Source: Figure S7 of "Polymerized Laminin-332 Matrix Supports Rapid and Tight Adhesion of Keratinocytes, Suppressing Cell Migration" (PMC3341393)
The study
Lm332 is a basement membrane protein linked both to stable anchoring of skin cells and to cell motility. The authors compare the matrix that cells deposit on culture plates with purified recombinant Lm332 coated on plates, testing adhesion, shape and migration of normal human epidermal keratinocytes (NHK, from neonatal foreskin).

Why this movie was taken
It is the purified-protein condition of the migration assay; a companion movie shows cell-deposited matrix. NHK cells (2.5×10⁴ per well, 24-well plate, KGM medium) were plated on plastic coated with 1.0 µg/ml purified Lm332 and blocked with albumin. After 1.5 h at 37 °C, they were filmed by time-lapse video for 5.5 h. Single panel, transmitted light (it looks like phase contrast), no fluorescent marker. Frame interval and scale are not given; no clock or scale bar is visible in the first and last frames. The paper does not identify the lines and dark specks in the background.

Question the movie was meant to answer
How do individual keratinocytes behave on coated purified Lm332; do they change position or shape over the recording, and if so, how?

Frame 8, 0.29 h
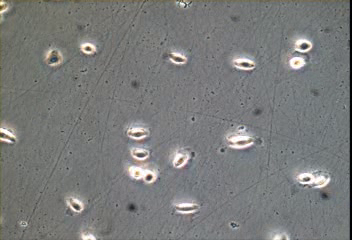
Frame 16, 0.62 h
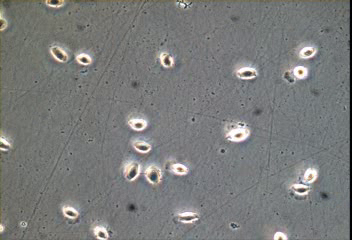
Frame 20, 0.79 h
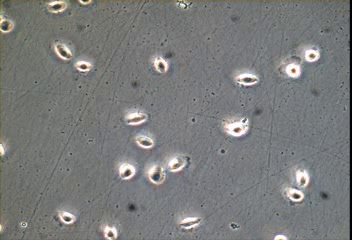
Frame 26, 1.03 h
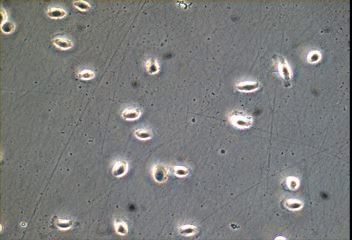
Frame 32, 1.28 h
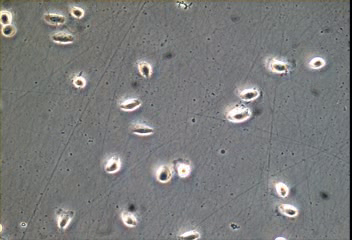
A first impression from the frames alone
One cell's protrusive front circles clockwise at a roughly regular half-hour period, then seems to lose its cycle on contact. Seen: the small cell's ruffle lies on the left/upper left at 0.12 h, upper right at 0.29 h, left again at 0.62 h, upper right at 0.79 h, underneath at 0.91 h, on top at 1.28 h and at the lower right at 1.41 h. These positions fit a single clockwise rotation that repeats about every half hour, for two to three turns. The notes describe single passes but not the repeat. From about 1.5 h the neighbour covers one flank, and the ruffle then mostly shifts or splits along the free flank (1.57-1.86 h). Inference: an excitable actin/Rac wave may circulate on the closed edge, with contact pinning it. Against a pure wave, the switch near 1.36 h had two sites active at once, and 1.03-1.24 h shows protrusion on both sides.

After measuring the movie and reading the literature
A skin cell's leading edge circles it twice
On purified laminin-332, one small human skin cell swept its ruffling front clockwise around itself twice at about 27 minutes per turn, then stalled before visibly pressing on its neighbour; one other cell of the 42 tracks measured made nearly one turn and then reversed with no neighbour close by.

A keratinocyte crawling on purified laminin-332 usually carries one ruffled sheet at its front. The first reader noticed that in one small central cell this sheet seems to go round the cell clockwise every half hour and to lose its rhythm when a neighbour presses on it. The proposed mechanism, an actin/Rac wave pinned by contact, cannot be tested in this phase-contrast movie; only the front's path can.

The circling is real in this cell. After removing near-duplicate frames (90 unique, about 3.7 min apart) and checking drift, I measured the direction of edge texture with the neighbour masked. From 0 to 0.87 h the front moved clockwise in 13 of 14 steps and completed two turns, about 27 min each. Random-sign steps do as well once in a thousand, or about 0.04 after allowing for 43 tracks; a cruder net-turn test gave 0.083. Texture shows two turns in 19 of 20 settings; dark pixels alone do not, because of one-sided shading.

The second half does not hold as written. The front stalls and splits at 0.87-0.99 h with the neighbour's centre still 22-25 px away; close apposition comes later (11 px at 1.65 h). The proposed third turn is not there, and a static smudge muddles some 'on top' readings. The front then runs anticlockwise along the free side, by roughly 110 degrees.

A second cell, at upper right, carried its front clockwise from right to upper left while touching or just leaving a neighbour. Later, with no other cell centre within 24 px, it swept about 320 degrees clockwise in 0.62 h and then about 130 degrees back; texture repeats this in 9 of 9 settings, other channels only with bias correction. So stalls and reversals need no contact, which meets one of the reader's own refuting conditions. But one such sweep somewhere in the movie is expected by chance with p=0.10, and this cell's period is longer, 46-50 min.

Rotation is uncommon: 0 of 31 long isolated runs match the target and 1 of 42 shows a near-full sweep. The matrix movie is a weak control because its flat cells are hard to measure.

The paper reports path length and static shape; Figs 6-10, all viewed, show no edge dynamics. The nearest paper opened describes travelling protrusion waves along the leading edge of fish keratocytes, with periods of minutes. I read this as a probable human keratinocyte case of a known behaviour. One cell with two turns does not establish a clock, and the role of contact is open.

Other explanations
1. Random reorientation that looks regular in a picked cell (about 25%). For: two turns only; corrected p about 0.04; the second cell's sweep is not rare enough set-wide (p=0.10). Against: the front is seen sliding continuously between sectors in both cells.

2. Contact or pinning by the neighbour ends the wave (about 12% as main cause). For: after overlap the front stays on the free flank, angular autocorrelation +0.5 to +0.8. Against: the stall precedes visible overlap (22-25 px) and the front then moves anticlockwise rather than stopping. In 1 of 1 other contact examined, the upper-right cell's front went clockwise from right to upper left (325 to 141 deg, f10-f19) while touching or just leaving its neighbour; that cell was also ragged at f28-f34 with others at least 25 px away and reversed while isolated. Contact restricting where protrusion occurs is plausible; contact causing loss of rhythm rests on one event.

3. Circling bleb (about 10% for the early phase). Lobes at f34-f56 are dark and round and may be blebs; the f2-f20 front is a ruffled sheet.

4. Imaging artefact (<5%). Drift is negligible and a static smudge or halo cannot rotate; both do bias some readings.

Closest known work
Nearest opened: PMC3086868 (passages read): fish keratocytes on highly adhesive substrate show travelling waves of protrusion along the leading edge, period 100-400 s. Same: sideways-moving protrusion in an epidermal cell. Differs: fish cells, several times faster, strong rather than easily detached adhesion, and along the leading edge only. Left as new: near-complete or complete turns of the front, roughly half-hour pace and reversal, in two human keratinocytes on laminin-332.

PMC3305346 (passages read): Dictyostelium boundary curvature waves and tilted protrusion streaks (lateral motion); full turns not described in the passages read.

PMC7380942 (abstract and two passages): periodic propagating Rac/Rho waves; possible mechanism, no rotating front in what I read.

PMC2645504 (passages read): feedback model of pseudopod placement; no rotation in passages read.

PMC8479871 (abstract only): excitable membrane waves pinned by curvature, not by contact.

Not readable: Döbereiner et al. 2006, 'Lateral membrane waves constitute a universal dynamic pattern of motile cells', cited by the first two. Rotating lamellipodium waves in polarising cells (Reeves and colleagues, 2018) is from memory, not found by search: a lead only, which could remove the remaining novelty.

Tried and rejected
First kymograph with automatic neighbour segmentation failed: neighbour merged into target, shading bias; replaced by hand-set centres and masks. Net-turn permutation gave p=0.083 for the target, a weak null because shuffled large steps also give large nets; kept here as a result against. The same test gave p=0.91 for the upper-right cell over its whole run. Isolated tracks (17 runs, 405 frames in S7; 25 runs, 482 frames in S8) show no general rotation. High coherence in two other tracks (S7 track 18, S8 track 67, up to 0.80) was mostly shading or poorly measured fronts by eye. In S8 angles often follow halo shading. The upper-right cell's f7-f20 net angle was unreliable (-37 deg, 6 of 9 clockwise; f7-f8 mis-measured beside the neighbour), so only f10-f19 is used, a choice made after seeing it.

